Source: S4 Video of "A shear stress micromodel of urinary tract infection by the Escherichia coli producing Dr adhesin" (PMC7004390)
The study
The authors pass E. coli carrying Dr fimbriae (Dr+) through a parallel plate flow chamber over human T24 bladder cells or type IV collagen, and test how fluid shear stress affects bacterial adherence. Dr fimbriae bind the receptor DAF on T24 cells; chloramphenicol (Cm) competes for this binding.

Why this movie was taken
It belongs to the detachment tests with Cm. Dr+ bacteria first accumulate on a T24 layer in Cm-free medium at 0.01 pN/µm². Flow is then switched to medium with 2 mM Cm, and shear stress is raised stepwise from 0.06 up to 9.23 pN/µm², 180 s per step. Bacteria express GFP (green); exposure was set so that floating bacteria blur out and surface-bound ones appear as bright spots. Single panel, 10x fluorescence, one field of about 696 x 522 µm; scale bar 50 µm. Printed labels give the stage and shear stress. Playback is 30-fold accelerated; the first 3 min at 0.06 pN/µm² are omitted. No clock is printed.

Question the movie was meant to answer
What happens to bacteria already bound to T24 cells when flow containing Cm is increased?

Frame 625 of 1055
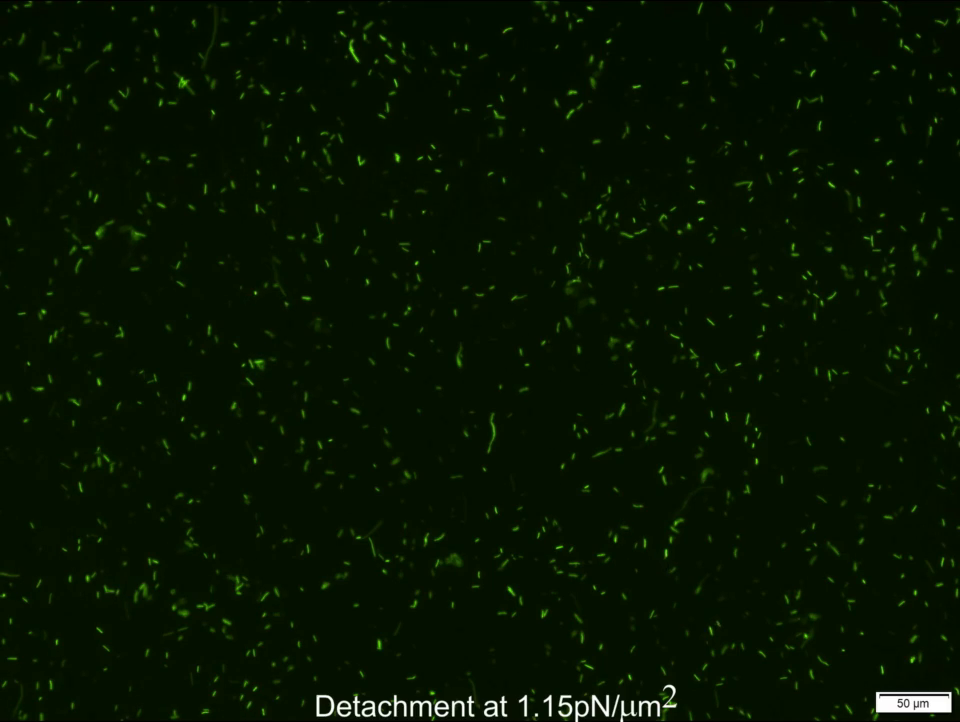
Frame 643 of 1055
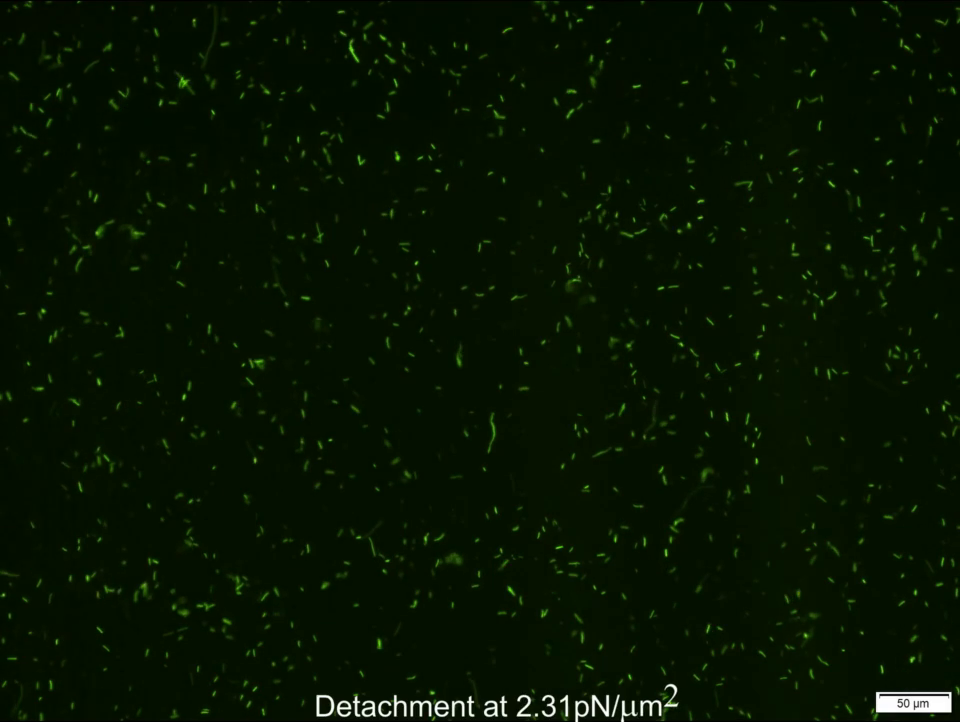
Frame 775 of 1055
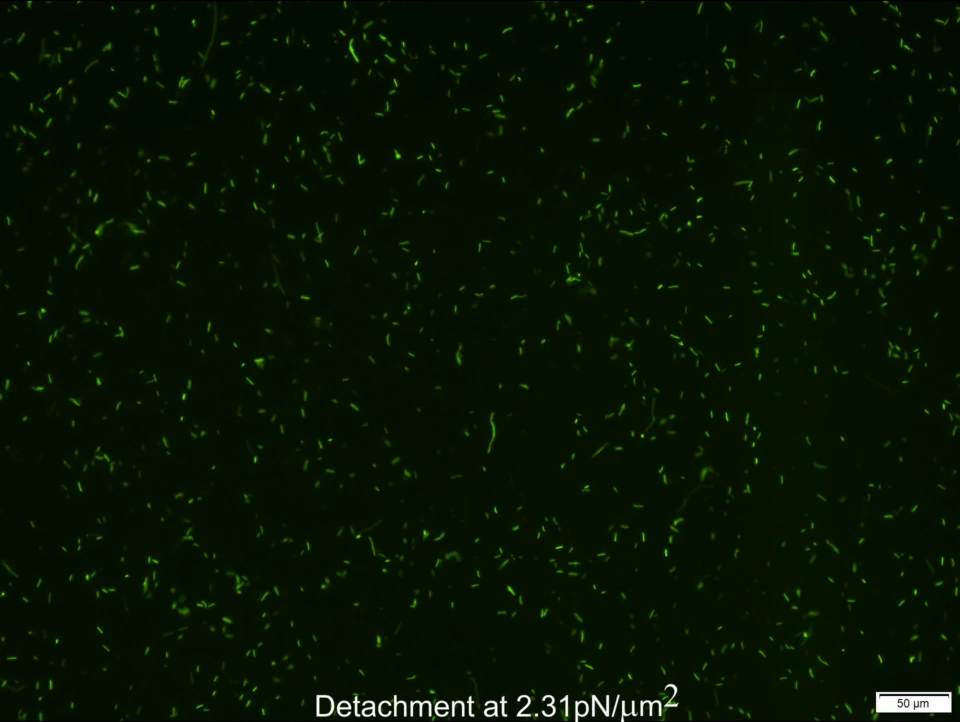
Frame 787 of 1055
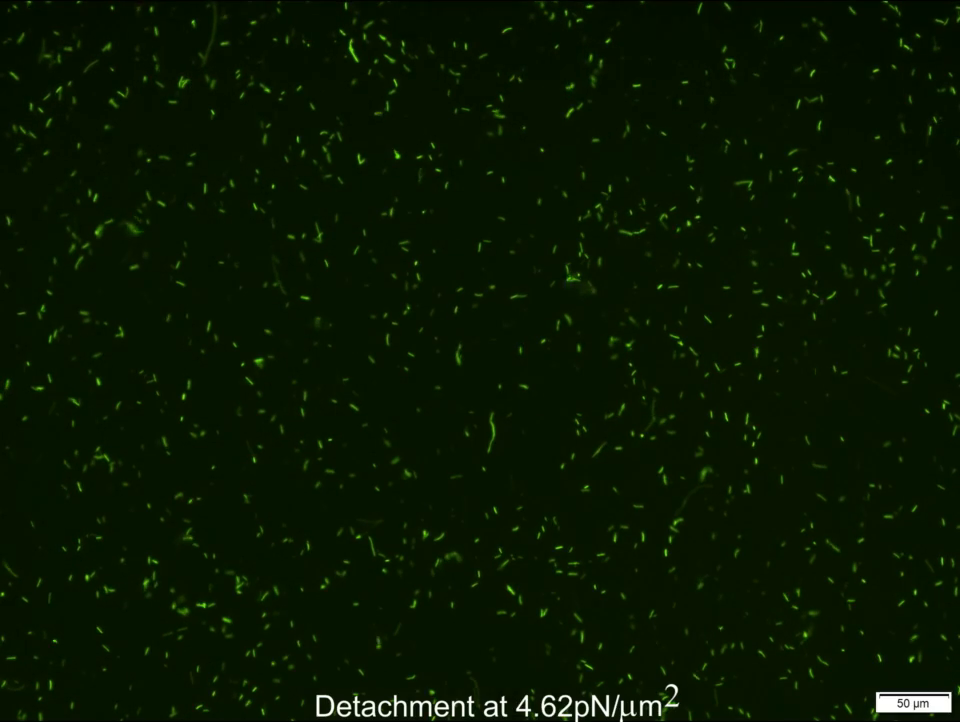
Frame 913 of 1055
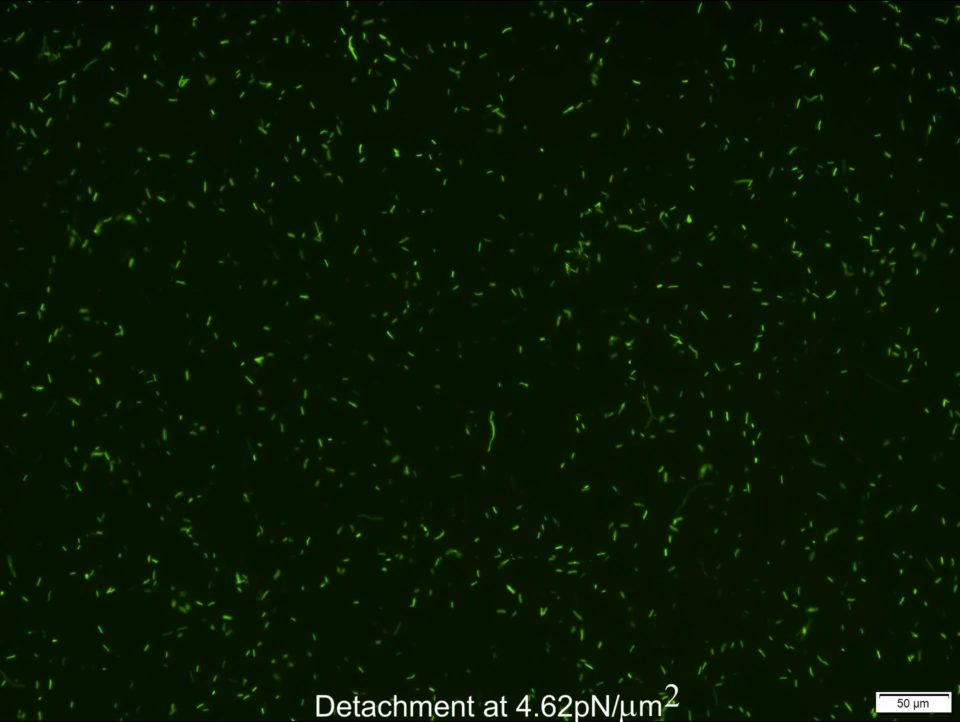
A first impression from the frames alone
Bound bacteria recoil upstream at each high-shear switch by an amount that grows with the previous load. Seen and measured in the notes: typical upstream slips are about 0.15, 0.4 and 0.6 µm at the switches to 2.31, 4.62 and 9.23, followed by downstream displacement under load. The recoil should reflect the load just removed (1.15, 2.31, 4.62). The last two recoils are close to the downstream drift measured in the step before (about 0.3 and 0.6 µm), so much of that drift may be stored elastically rather than being slippage of bonds. The loosest cells recoil about 1–2 µm, so this is not a rigid stage shift. Inference: the bacteria sit on a compliant link, which could be T24 cortex or membrane, tethers pulled through GPI-anchored DAF, or fimbriae. Such a link could cushion bonds and spread load, and might help explain survival in chloramphenicol. The brief drop in flow at the switch is itself inferred from slow-moving bodies.

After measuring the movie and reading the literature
Bound bacteria spring back when flow briefly drops
At the last flow change, 652 of 689 tracked bacteria on a bladder-cell layer sprang upstream and were then pushed down again, whereas bacteria on collagen-coated plastic barely moved, which suggests, without proving it, that the soft host cells supply much of the spring.

The recoil is real; its source is only partly established. No test here isolates the host cell (fixed cells, cytoskeletal drugs or a rigid DAF surface), no pump trace is given, and a local comparison of host and bacterial motion came out weak or null.

At the last switch 652 of 689 tracked bacteria slip upstream by more than 0.1 µm, at the one before 610 of 698, and in ordinary frame pairs 1 of 724 and 1 of 721. Medians are 0.14, 0.43 and 0.62 µm at the last three switches. The same bacteria recoil most each time, and roughly half of the displacement gained under load is recovered. Growth with previous load is not general: two low loads give equal slips, and S3 breaks the order.

The effect repeats without chloramphenicol in S3 along a different image axis, with 513 of 519 at its last switch. On collagen-coated dishes, in one movie, only 1 of 316 bacterium-switch measurements exceeds 0.3 µm, against 558 of 689 at the last T24 switch. The flow dip on collagen is not shown independently, but loading to 9.23 also moves those bacteria only 0.09 µm, against 1.55 µm on T24.

This points to the host side. In S3 the layer's own texture recoils by 37-61% of the bacterial amount, and a control shifting only bacteria gives zero. Outlines shift and budding cells straighten. Cell body, cortex and membrane tethers cannot be separated, and a fimbrial contribution is not excluded.

Recoil does not mark the survivors. By the end, 85 of 176 of the most compliant quarter were missing from their site, against 10 of 176 of the least. This holds for isolated bacteria, with wider search windows, and in S3 once 9.23 follows (81/180 against 13/180). At lower load in S3 it is weak (p 0.05). Missing can include bacteria that slid beyond the window.

After the relaxed frame 1036 in S3, in the step labelled 4.62, 396 of 674 bacteria drift upstream and 113 downstream; at the same label in the main movie 645 of 668 move downstream. I infer, without a pump record, that this layer felt little load in that step. This concerns one replicate.

The figures that show these detachment tests (2, 3, 4, S2, S3, S4) plot counts or fractions, not recoil. The nearest known result is upstream recoil of type 1-piliated E. coli on a rigid surface (PMC3683016). What is left as new is the Dr-on-live-cell case and its likely host-side spring.

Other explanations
1. Stage, glass or focus shift as main cause: 0.03. For: nearly all bacteria move, the 5th percentile at the last main switch is +0.09 µm, and a transverse offset of -0.16 µm occurs at 777. S3 also shows transverse offsets of about 0.09 µm. Against: wide spread, per-bacterium repeatability, flow axis in both T24 movies. It may add 0.1-0.2 µm.

2. Codec or splice artefact: 0.02. Keyframes at 677, 797 and 1037 release hidden motion downstream, not upstream. Dim texture in S3 is the most exposed measurement.

3. Fimbrial spring alone: 0.10. Against: Dr-fimbriated bacteria barely move on collagen, and Dr fibres are thin and flexible rather than coiled rods. Not excluded, since receptor and contact differ and only one collagen density (0.2 µg/ml) was seen.

4. Membrane tethers through DAF, a host-side variant: about 0.2 as the dominant part, counted within the 0.65. It would fit bacteria moving more than the layer and the weak local correlation.

5. Brief backflow: 0.05. Not excluded; the relaxed position holds and recoil follows earlier displacement.

6. Unresolved mixture: 0.15.

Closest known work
Nearest, opened: PMC3683016. Type 1-piliated E. coli in a parallel plate chamber move downstream when shear rises and back upstream, nearly to their start, when it falls; the authors discuss a shock absorber. Same: reversible upstream recoil of bound E. coli on lowering shear. Left as new: Dr-fimbriated bacteria on live bladder cells, with recoil nearly absent on a rigid collagen surface, host-layer motion in one movie, and higher loss of the most compliant bacteria.

PMC8406306 (opened in part): host membrane mechanics and flow regulate E. coli attachment to HeLa cells; passages read cover attachment and residence, not displacement.

PMC13608002 (opened in part): Dr envelope 200-300 nm thick, detachment on glass and polystyrene; no recoil in the passages read.

PMC4256016 (abstract only): yielding elastic tethers stabilise adhesion; bacterial side.

PMC2642725 (abstract only): meningococci reorganise the host surface to resist shear; active remodelling.

Two searches for deformation of adherent layers under flow showed no match.

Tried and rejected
- Proportionality to previous load: not general.
- Length or orientation dependence: none.
- Local tissue-bacteria match in S3: weak or null.
- Layer tracking in the main movie: too dim (5/40 and 25/40 windows).
- S8: slow drift only, no load cycle.
- Slow bodies as a flow gauge in S7: none seen, uninformative.
- S3 loss from 1027 to 1270 (82/180 in the top quartile): mostly a search-window artefact, since bacteria had moved upstream; 15/180 with a window open upstream.
- Recoil-loss link in S3 at lower load (781 to 1027): weak, 7/179, 4/178, 12/178, 13/179, p 0.05 (0.04 to 0.10 with other windows). So the link is claimed only when the highest loads follow.
- Recoil as protection: not supported between bacteria; whether compliance protects the population is untested.

